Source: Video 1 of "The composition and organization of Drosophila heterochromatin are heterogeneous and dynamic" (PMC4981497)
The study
The authors look for proteins that bind or regulate Heterochromatin Protein 1a (HP1a), the protein that marks the heterochromatin domain of the nucleus. They tag candidate and known heterochromatin proteins with fluorescent labels and image them in cultured Drosophila cells.

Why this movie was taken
It is one of a set of live recordings following a tagged HP1a partner alongside HP1a in cycling cells. Here the partner is HP2, already known to bind HP1a. The cells are Drosophila S2 cells; no drug or RNAi treatment is mentioned. Red is mCherry-HP1a (heterochromatin domain); green is GFP-HP2. There is no separate cell-cycle marker in this movie; a visible mitosis is used to tell G2 (before) from G1 (after). Panels: top left, red channel (labelled W=594); top right, green channel (W=523); bottom right, merge; bottom left, empty except for the scale bar. The printed clock runs from 0 to 18 h, about 20 min per frame over 55 frames. Scale bar 10 µm.

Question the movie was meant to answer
Where is HP2 relative to HP1a in the nucleus, and does this stay the same or differ across the cell cycle?

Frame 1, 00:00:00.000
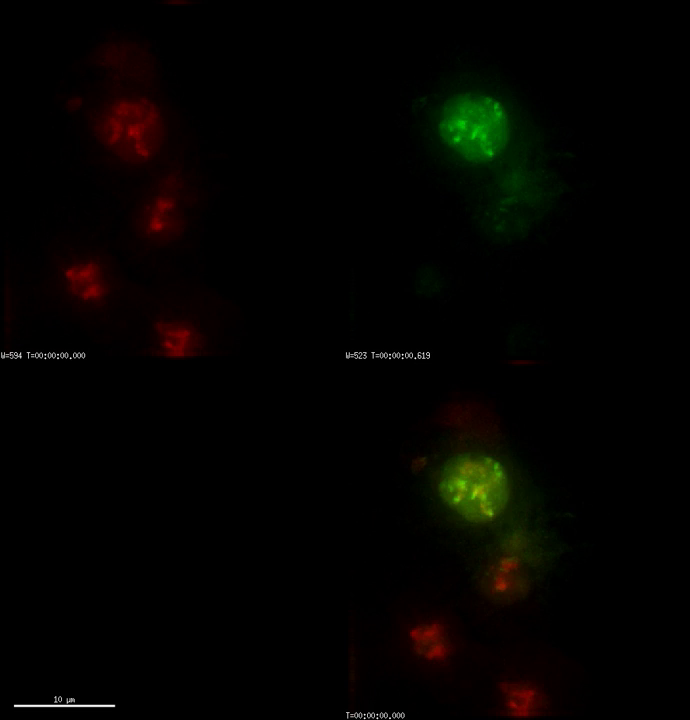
The brightest cell is in interphase, holding its pericentromeric repeats together as heterochromatin inside an intact, round nucleus about 7 µm across. In Drosophila generally, HP1a docks through its chromodomain on histone H3 methylated at lysine 9. It dimerises through its chromoshadow domain, and that dimer offers a surface that recruits partners, HP2 among them. Such chromatin keeps repeats compact and mostly silent. Most HP1a normally leaves the chromosomes in mitosis and returns as the daughter nuclei re-form, so the domain has to be rebuilt every cycle.

Here mCherry-HP1a forms several irregular, connected blocks, and GFP-HP2 concentrates in many of the same places over a diffuse nucleoplasmic pool. The match is not exact: HP2 is relatively strong in spots along one nuclear edge, while one HP1a-containing patch has comparatively little. HP2 may therefore favour subregions of the domain, although unequal tag levels or focus could contribute.

The neighbours have clear HP1a domains but little GFP-HP2, probably because they express the construct weakly, so this one cell carries the test. Its large nucleus would suit G2, but only a later division can establish that, and show whether HP2's pattern differs in G1.

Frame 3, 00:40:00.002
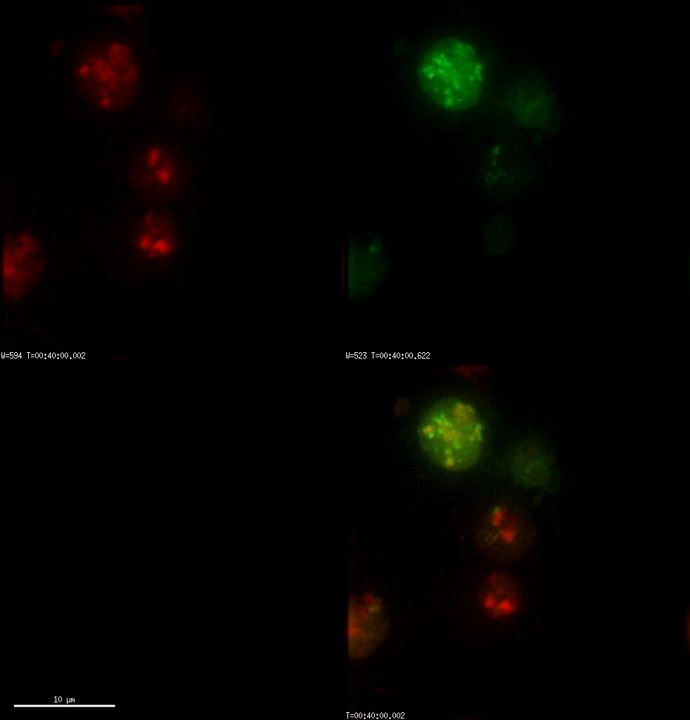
The bright cell is still in interphase, keeping HP1a and HP2 in a round nucleus with no chromosome condensation or division, so its cycle stage is still unknown. Its HP1a domain now appears as several rounded blocks, while HP2 occupies many smaller foci. Most foci lie on HP1a or at its border; a few, notably at one nuclear edge, have little HP1a. On average HP2 is still about 1.4 times denser in HP1a chromatin than away from it, so sharing is the rule and separation the exception. The layout differs at each time point, but nuclear rotation or a new focal plane could account for that as easily as remodelling.

The neighbour below now shows the same partial separation: one HP2 focus borders an HP1a block, and a small cluster sits apart from the main blocks. This corrects my view that one cell carries the whole test. Because this cell has little GFP-HP2, excess HP2 is a less likely cause of the mismatch. HP2 may also bind sites where HP1a is sparse. Its AT-hook motifs might help it hold DNA there, and in other work HP2 marks AT-rich promoters, though ones that carry HP1a (PMC3499360); this movie does not test either.

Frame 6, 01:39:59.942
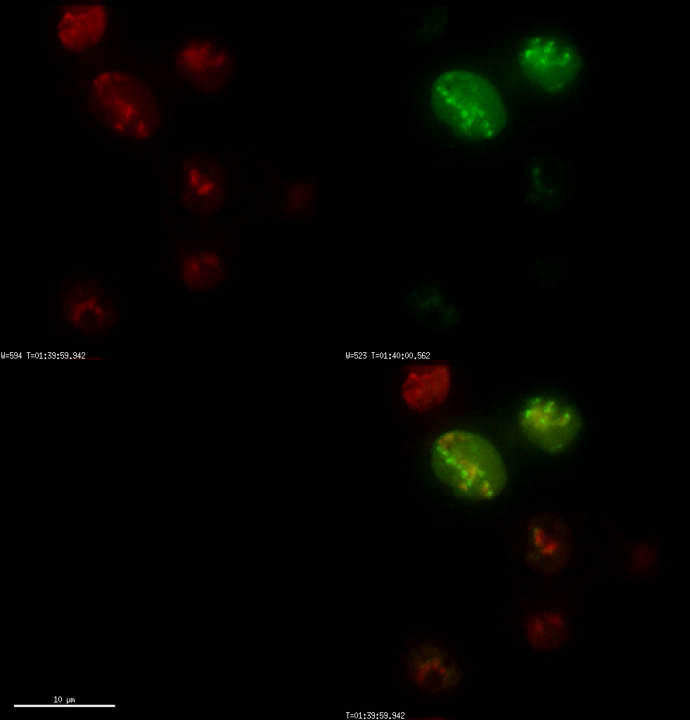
The bright cell is still in interphase and seems to keep the internal arrangement of its heterochromatin even as its nucleus changes shape. Over the hour the nucleus stretches steadily from nearly round to an oval about 8 µm long, with no condensation or division. Forces from the cytoskeleton or a change in cell attachment probably cause this, though tilting could contribute. HP1a and HP2 now share an irregular band along the long axis, leaving much of the nucleoplasm with only diffuse HP2. An HP1a patch with little HP2 recurs near one end while HP2-rich foci sit beside it, so the mismatch looks more like a lasting subdivision of the domain than a passing fluctuation.

The upper-right neighbour now shows strong HP2 foci on and beside HP1a. I was wrong to call all the neighbours weak expressers: this one was probably out of focus, though rising expression could add to the change. The cell below keeps its HP2 foci along the flank of its HP1a blocks. No mitosis has yet separated G2 from G1.

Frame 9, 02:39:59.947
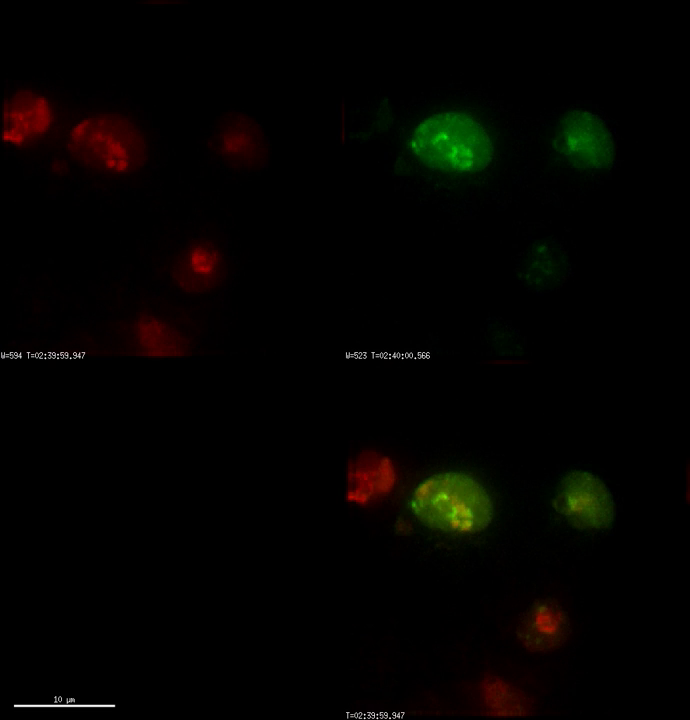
The bright cell is still in interphase and keeps its uneven HP1a-HP2 arrangement while its nucleus deforms reversibly. The nucleus rounded up, then became oval again along a different axis, so the earlier stretch was part of a fluctuation rather than a steady elongation. Cytoskeletal forces or tumbling of a loosely attached cell could explain this. An HP1a patch with little HP2 still lies near one end with HP2-rich foci beside it, and elsewhere HP2 now traces curved borders around and between HP1a blocks. That recurrence supports a lasting subdivision of the domain.

The right-hand neighbour has lost most of its sharp HP2 foci, leaving a diffuse pool and a weak patch. Its HP1a blurs too, so a focus change is likelier than selective HP2 release, though early loosening of the domain before mitosis cannot be excluded. In the cell below, HP1a is one compact block with small HP2 foci scattered mostly outside it. No cell has visibly divided.

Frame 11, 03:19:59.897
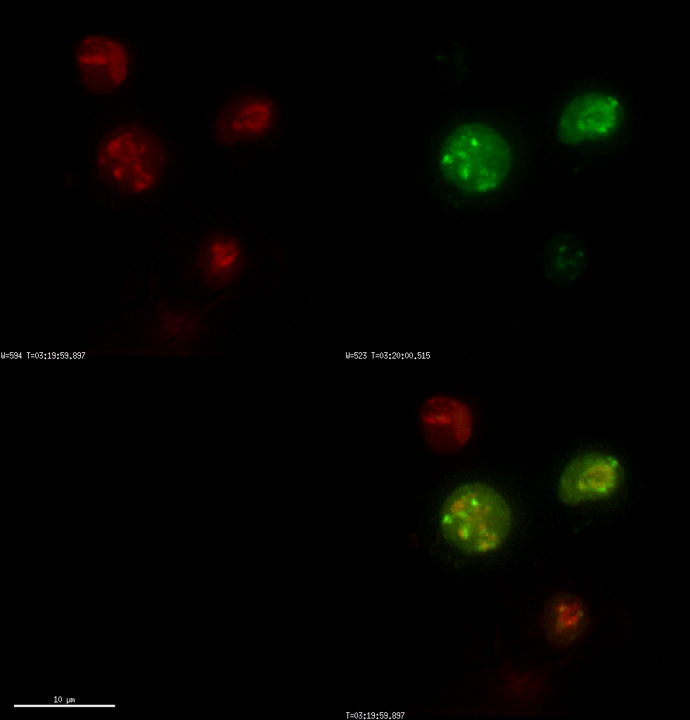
The right-hand neighbour again shows an organised heterochromatin domain, which argues that it never dismantled it. Its HP2 stayed mostly diffuse for another 20 minutes, then by the next time point both proteins were sharp together: a ring-like HP1a territory carrying HP2, with an HP2-rich, HP1a-poor focus at the nuclear edge. Joint recovery without division fits the nucleus rolling back into focus, and weakens the pre-mitotic loosening I had left open.

The bright cell is still in interphase, its diffuse HP2 pool confined to a nucleus that has rounded up again to about 7 µm. HP1a first lay in two clusters with HP2 foci strung between them, and now forms several scattered blocks; rotation could produce this without chromatin moving apart. The HP2-poor HP1a patch and the edge foci beside it persist, again pointing to stable subregions.

In the cell below, several HP2 foci now border or overlap HP1a, so their earlier scatter was not fixed. G1 remains untested.

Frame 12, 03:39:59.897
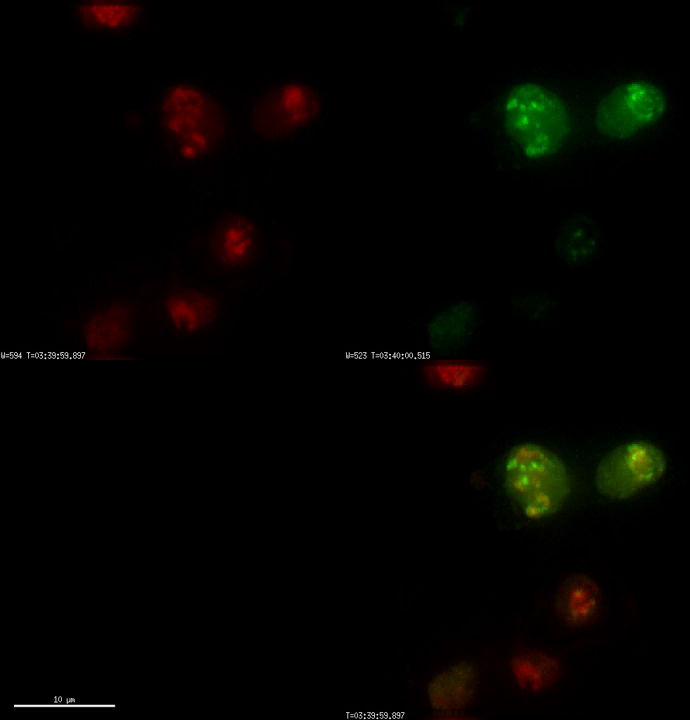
The bright cell keeps its heterochromatin to one side of the nucleus, leaving the rest to chromatin that holds only diffuse HP2. The nucleus has gone from round to oval again, and the HP1a blocks that looked scattered now line one flank. A roll that brings the domain into side view explains this more simply than blocks migrating together within 20 minutes. At one end an HP1a patch with little HP2 still sits beside HP2-rich edge foci, while at the other HP2 and HP1a overlap in a curved cluster. Both kinds of subregion therefore coexist in one nucleus.

The right-hand neighbour shows the same polarity: HP1a is one compact block near one end, HP2 coats parts of it and dots its surroundings, and the ring-like view is gone, probably through tilting. In *Drosophila* generally, pericentromeric repeats often cluster, which could produce this layout.

The cells shift by different amounts, which suits loosely attached S2 cells. No mitosis is visible, so G1 remains untested.

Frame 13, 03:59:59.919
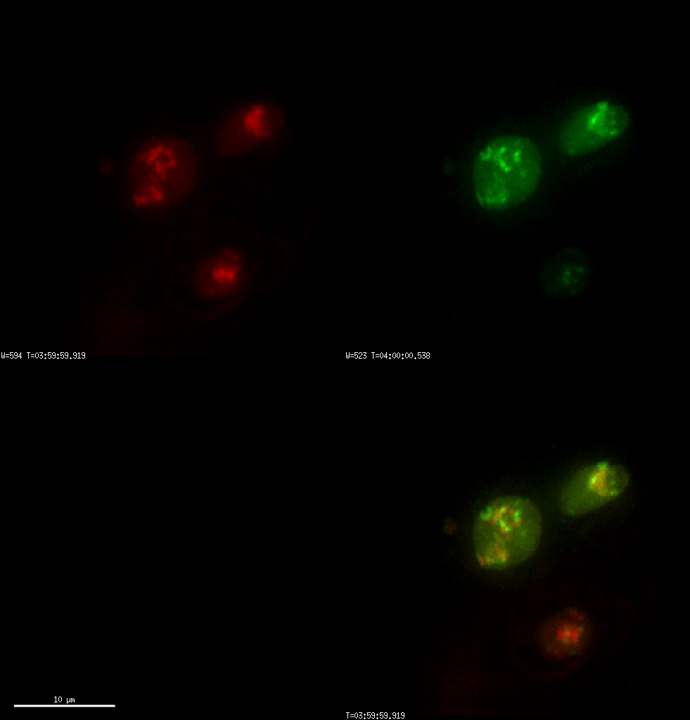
The bright cell keeps its heterochromatin on one flank of an intact interphase nucleus, now rounder again, but the HP2 balance along it looks different. HP1a forms two clusters. In one, HP2-rich foci run around and between the HP1a blocks and out to the nuclear edge. In the other, HP2 is weaker and leaves an HP1a-rich tip. The HP2-poor HP1a patch I had followed at the opposite end is no longer distinct, so I should not have treated it as one stable patch. The mixed pattern recurs, but HP2 may exchange between sites, or overlapping depths may alter the apparent match.

The right-hand neighbour's nucleus is elongated, about 7.5 by 4.5 µm and only slightly narrower than 20 minutes ago, and its polarity survives. HP1a stays a compact block toward one end, with HP2 in a strong band along its flank and foci beyond it.

The cells shift by unequal amounts, and others have left view, as loosely attached cells might. None visibly divides, so G1 remains untested.

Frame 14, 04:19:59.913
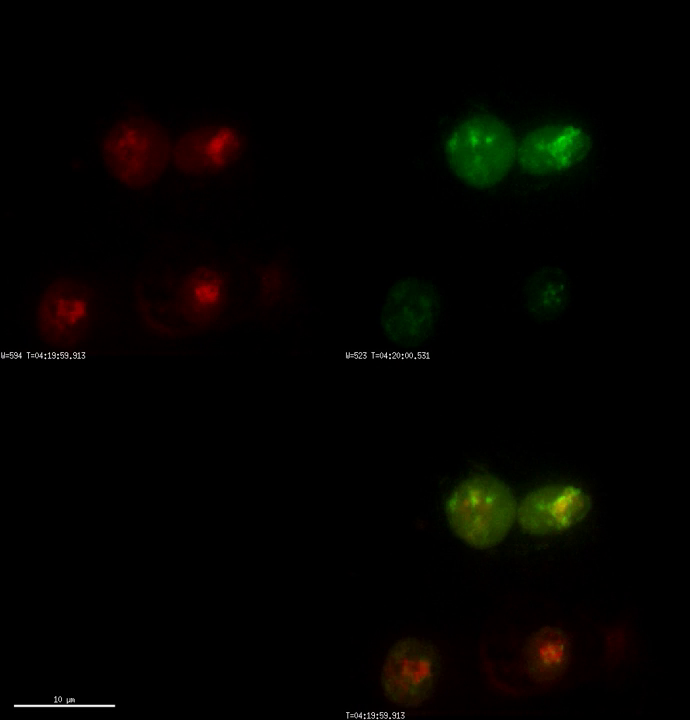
The bright cell now shows much less contrast between heterochromatin and nucleoplasm. Its HP1a blocks have faded into a few weak patches over a diffuse pool, and HP2 has gone from a branching network to a few foci. The two strongest foci sit on the HP1a that remains, while a weaker one lies at the nuclear edge with little HP1a. The nuclear outline stays clear and still holds the diffuse pool, so this is not mitosis. The right-hand neighbour keeps a sharp HP1a block with HP2 over and around it, so focus has not failed across the field, but the bright nucleus may have rolled its domain out of the focal plane. That is the likelier reading, because its neighbour blurred and recovered the same way; early loosening before mitosis remains possible.

The two nuclei now almost touch. They were already separate, so this is cells drifting together, not division. A cell at lower left shows a compact HP1a domain but mostly diffuse, weakly patchy HP2, so HP2 enrichment varies between cells. G1 remains untested.

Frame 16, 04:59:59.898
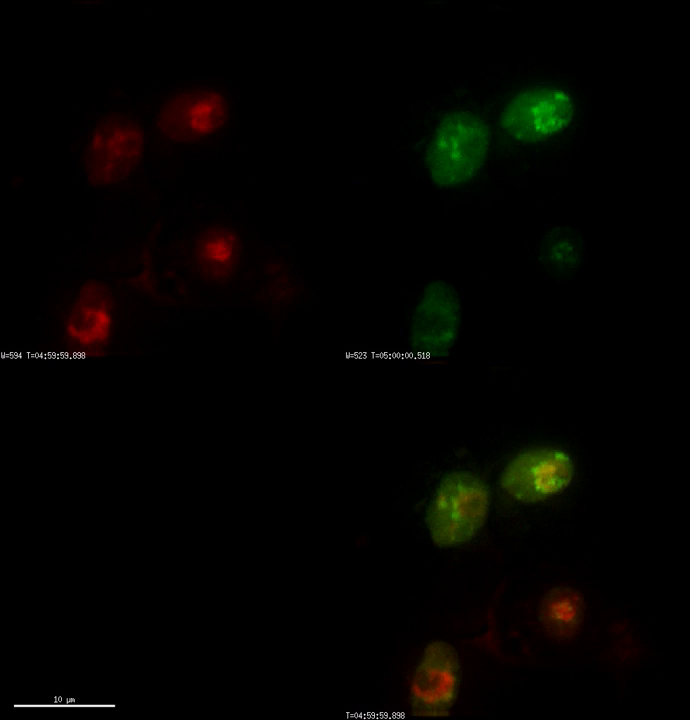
The bright cell has kept its heterochromatin domain, which argues against the pre-mitotic loosening I left open. Twenty minutes after it faded, HP1a lined one nuclear flank with HP2-rich foci at both ends; now HP1a forms a patch to one side, with HP2 concentrated along its inner border. The nuclear outline changed from round to oval too, so the domain most likely rolled back into focus.

The right-hand neighbour has HP2 bordering and partly overlapping its compact HP1a block, plus an HP1a-poor focus at the nuclear tip. HP2 foci therefore often sit at the domain's borders, yet in both cells HP2 is on average densest within HP1a chromatin, about 1.4 times its level elsewhere in the bright cell and 1.7 times in the neighbour. Borders are one favoured place rather than an alternative to the domain itself. Their nuclei pressed together, then moved apart intact, confirming two separate cells.

The lower-left cell blurred and returned with HP1a curved around a dark space, while HP2 stayed mostly diffuse. That space may be the nucleolus, since *Drosophila* ribosomal DNA lies within heterochromatin, but no nucleolar marker tests this. No mitosis has occurred, so G1 remains untested.

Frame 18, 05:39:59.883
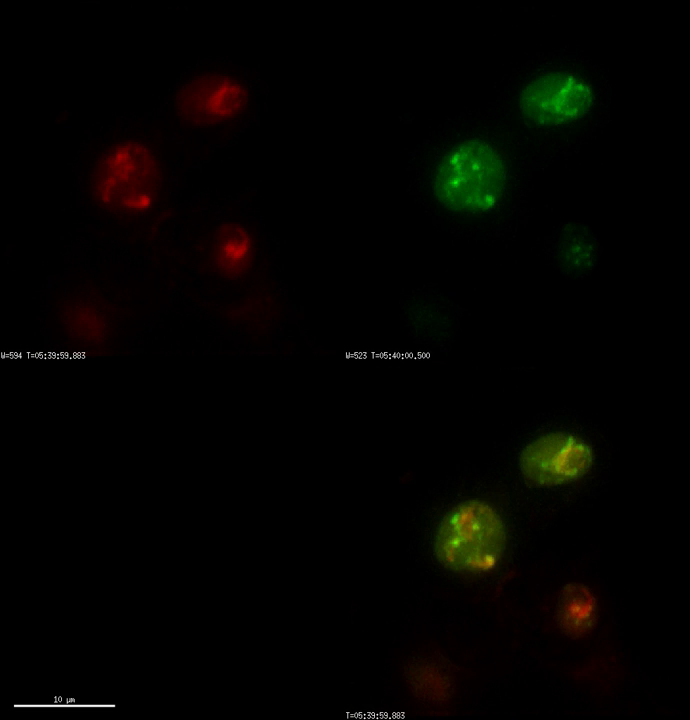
The bright cell still keeps HP1a and HP2 in an interphase nucleus, now rounded up again to about 7 µm. HP1a was spread across an oval nucleus with HP2 foci along one side 20 minutes earlier; now it forms separate blocks. HP2-rich, HP1a-poor foci flank one block, while another at the nuclear edge overlaps HP2 at one end. Rolling could expose different parts of the domain this way, so the new foci need not mean fresh HP2 recruitment.

The right-hand neighbour's HP1a again curves around a dimmer centre, with HP2 in a strand along its inward-facing border and foci near the nuclear edge. The ring's return supports tilting as the reason it vanished earlier. HP2 in both cells still sits within the HP1a domain as well as along its borders.

The lower-left cell's HP2 weakly followed its HP1a ring midway, so "mostly diffuse" understated its binding. Both signals then blurred, probably as the cell left focus, though mitotic rounding remains possible. No division is visible, so G1 remains untested.

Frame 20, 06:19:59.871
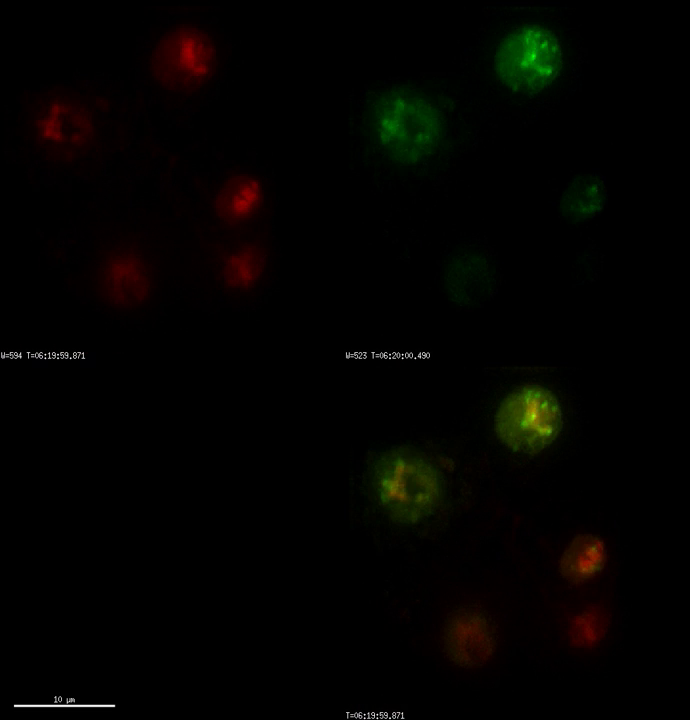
The bright cell may be starting to change state, though a focus shift explains it at least as well. Its HP1a sat in two clusters on opposite flanks of an oval nucleus 20 minutes earlier, with HP2-rich foci alongside. Now the nucleus is rounder and dimmer in both labels, and its edge is soft, with faint HP2 haze outside it. HP1a and HP2 surround a dark space, probably the nucleolus, which also excludes diffuse HP2. The haze could mean HP2 leaking through a loosening envelope before mitosis, but defocus would spread light the same way, and HP1a has not dispersed.

The right-hand neighbour rounds up while HP1a stays to one side, bordered by HP2 strands and foci, so its marginal pattern survives the shape change.

The lower-left cell regained a sharp HP1a ring with weaker HP2 along its outer side, then blurred again, which argues against the mitotic rounding I left open. A lower-right cell has HP1a but almost no HP2, probably from low expression. G1 remains untested.

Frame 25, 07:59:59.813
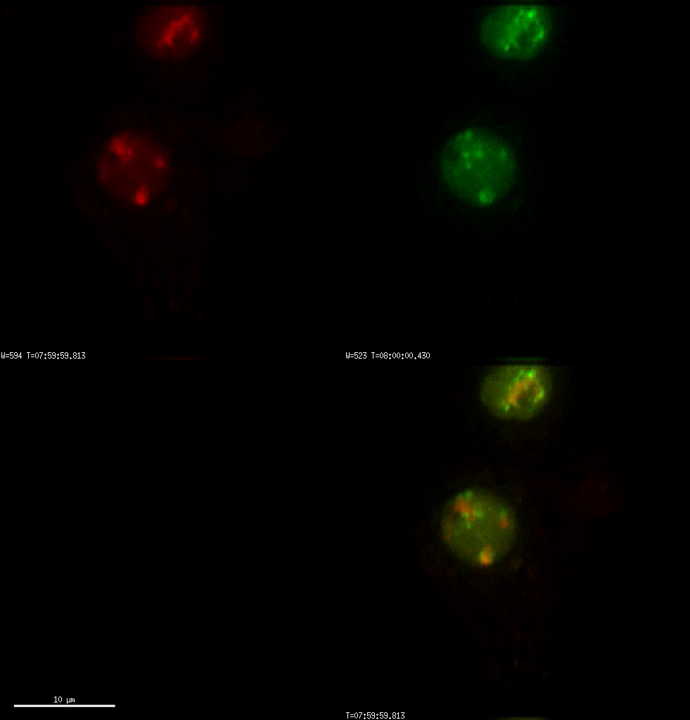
The bright cell still has an intact interphase nucleus, with its heterochromatin now in well-separated blocks near the edge. The nuclear outline sharpened and again confines the diffuse HP2, so the earlier haze was probably defocus rather than a leaking envelope. HP1a went from one cluster beside a dark space to an irregular cluster plus two smaller blocks. That three-part layout has lasted about 40 minutes, while the lower block shifted along the nuclear edge as if the nucleus had turned. The blocks may be separating, or a roll may have exposed the gaps between them. HP2 overlaps the lower block, borders the large cluster and is sparse on the third.

The cell's HP2 has also thinned: its average nuclear level is about 40% below the start, against roughly 10% for HP1a, while the right-hand neighbour's has held. The nucleus has widened to about 7.5 µm or more, so dilution could explain part of this; HP2 turnover outpacing synthesis could explain the rest. Bleaching alone would have dimmed the neighbour too, unless it makes more HP2.

The right-hand neighbour keeps its HP1a around a dim centre with HP2 foci along the outside.

The lower-right cell briefly showed weak HP2, so it does express the tag. The lower cells then blurred and left the focal plane. None visibly divided, so G1 remains untested.

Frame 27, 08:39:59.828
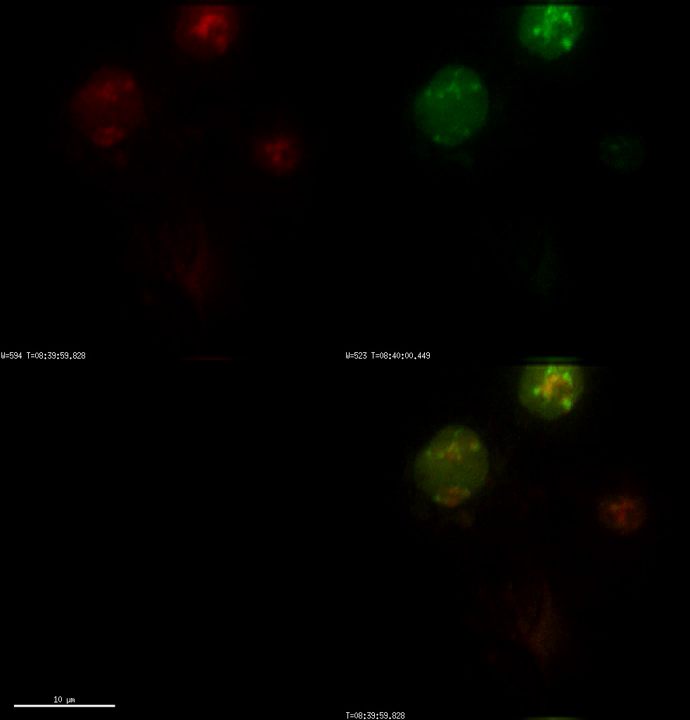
The bright cell keeps its heterochromatin split between opposite sides of an intact interphase nucleus. One HP1a cluster and the block facing it hold their places throughout, even as the nucleus changes from round to slightly oval, so the separation is more than a momentary view, though it may not be new. HP2 foci sharpened around the cluster after 20 minutes, which weakens the case for partial release. Now HP1a chromatin stands out only about 1.8-fold over the nucleoplasm, down from 2.4-fold, and HP2 no longer fills the facing block but sits mainly at its edge. The nuclear outline is still clear and the neighbour's contrast is unchanged, so binding may be loosening, but a focal plane cutting this nucleus at another level would look similar.

The upper neighbour's HP1a curved around a dim centre, then became a branched cluster, with strong HP2 foci on its outer edges each time.

The small nucleus coming back into focus on the right, about 4.5 µm wide with several HP1a blocks and weak HP2 foci, is very probably the cell that had lain below the bright one. It returns at the same place, with the same size and faint HP2, after blurring. No division produced it, so it says nothing about G1, which remains untested.

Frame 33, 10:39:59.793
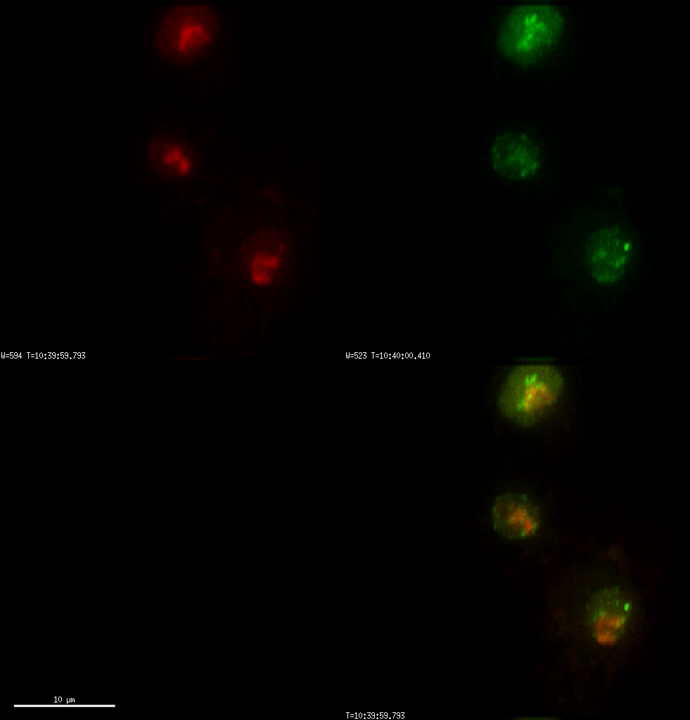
The bright cell has divided, so its nuclei can at last be compared across mitosis: G2 before, early G1 now. Within 20 minutes its nuclear boundary vanished and most HP1a and HP2 spread through a rounded cell about 12 µm across, while the upper neighbour stayed intact, which rules out a general loss of focus. By 09:20 HP1a marked two bars about 17 µm apart at opposite ends of an elongated, constricted cell, probably the clustered pericentromeres of separating chromosomes. HP2 showed at most a trace on one of them. By 09:40 HP2 had gathered in both small new nuclei and already formed foci on the HP1a chromatin, at about twice its level in the surrounding cell. It stayed there through 10:20 as the nuclei grew toward about 5 µm.

HP1a therefore returns before HP2, but by no more than about 20 minutes, perhaps because HP2 needs nuclear import or an HP1a platform. The daughters now differ. In the upper one HP2 is still about 1.6 times denser on HP1a than elsewhere in the nucleus. In the lower one it is nearly even, with foci beside HP1a and a strong HP1a-poor one at the nuclear edge. HP2 thus reloads onto heterochromatin at once in early G1, though unevenly.

The loss of HP1a contrast at 08:40 may have been the start of mitotic release.

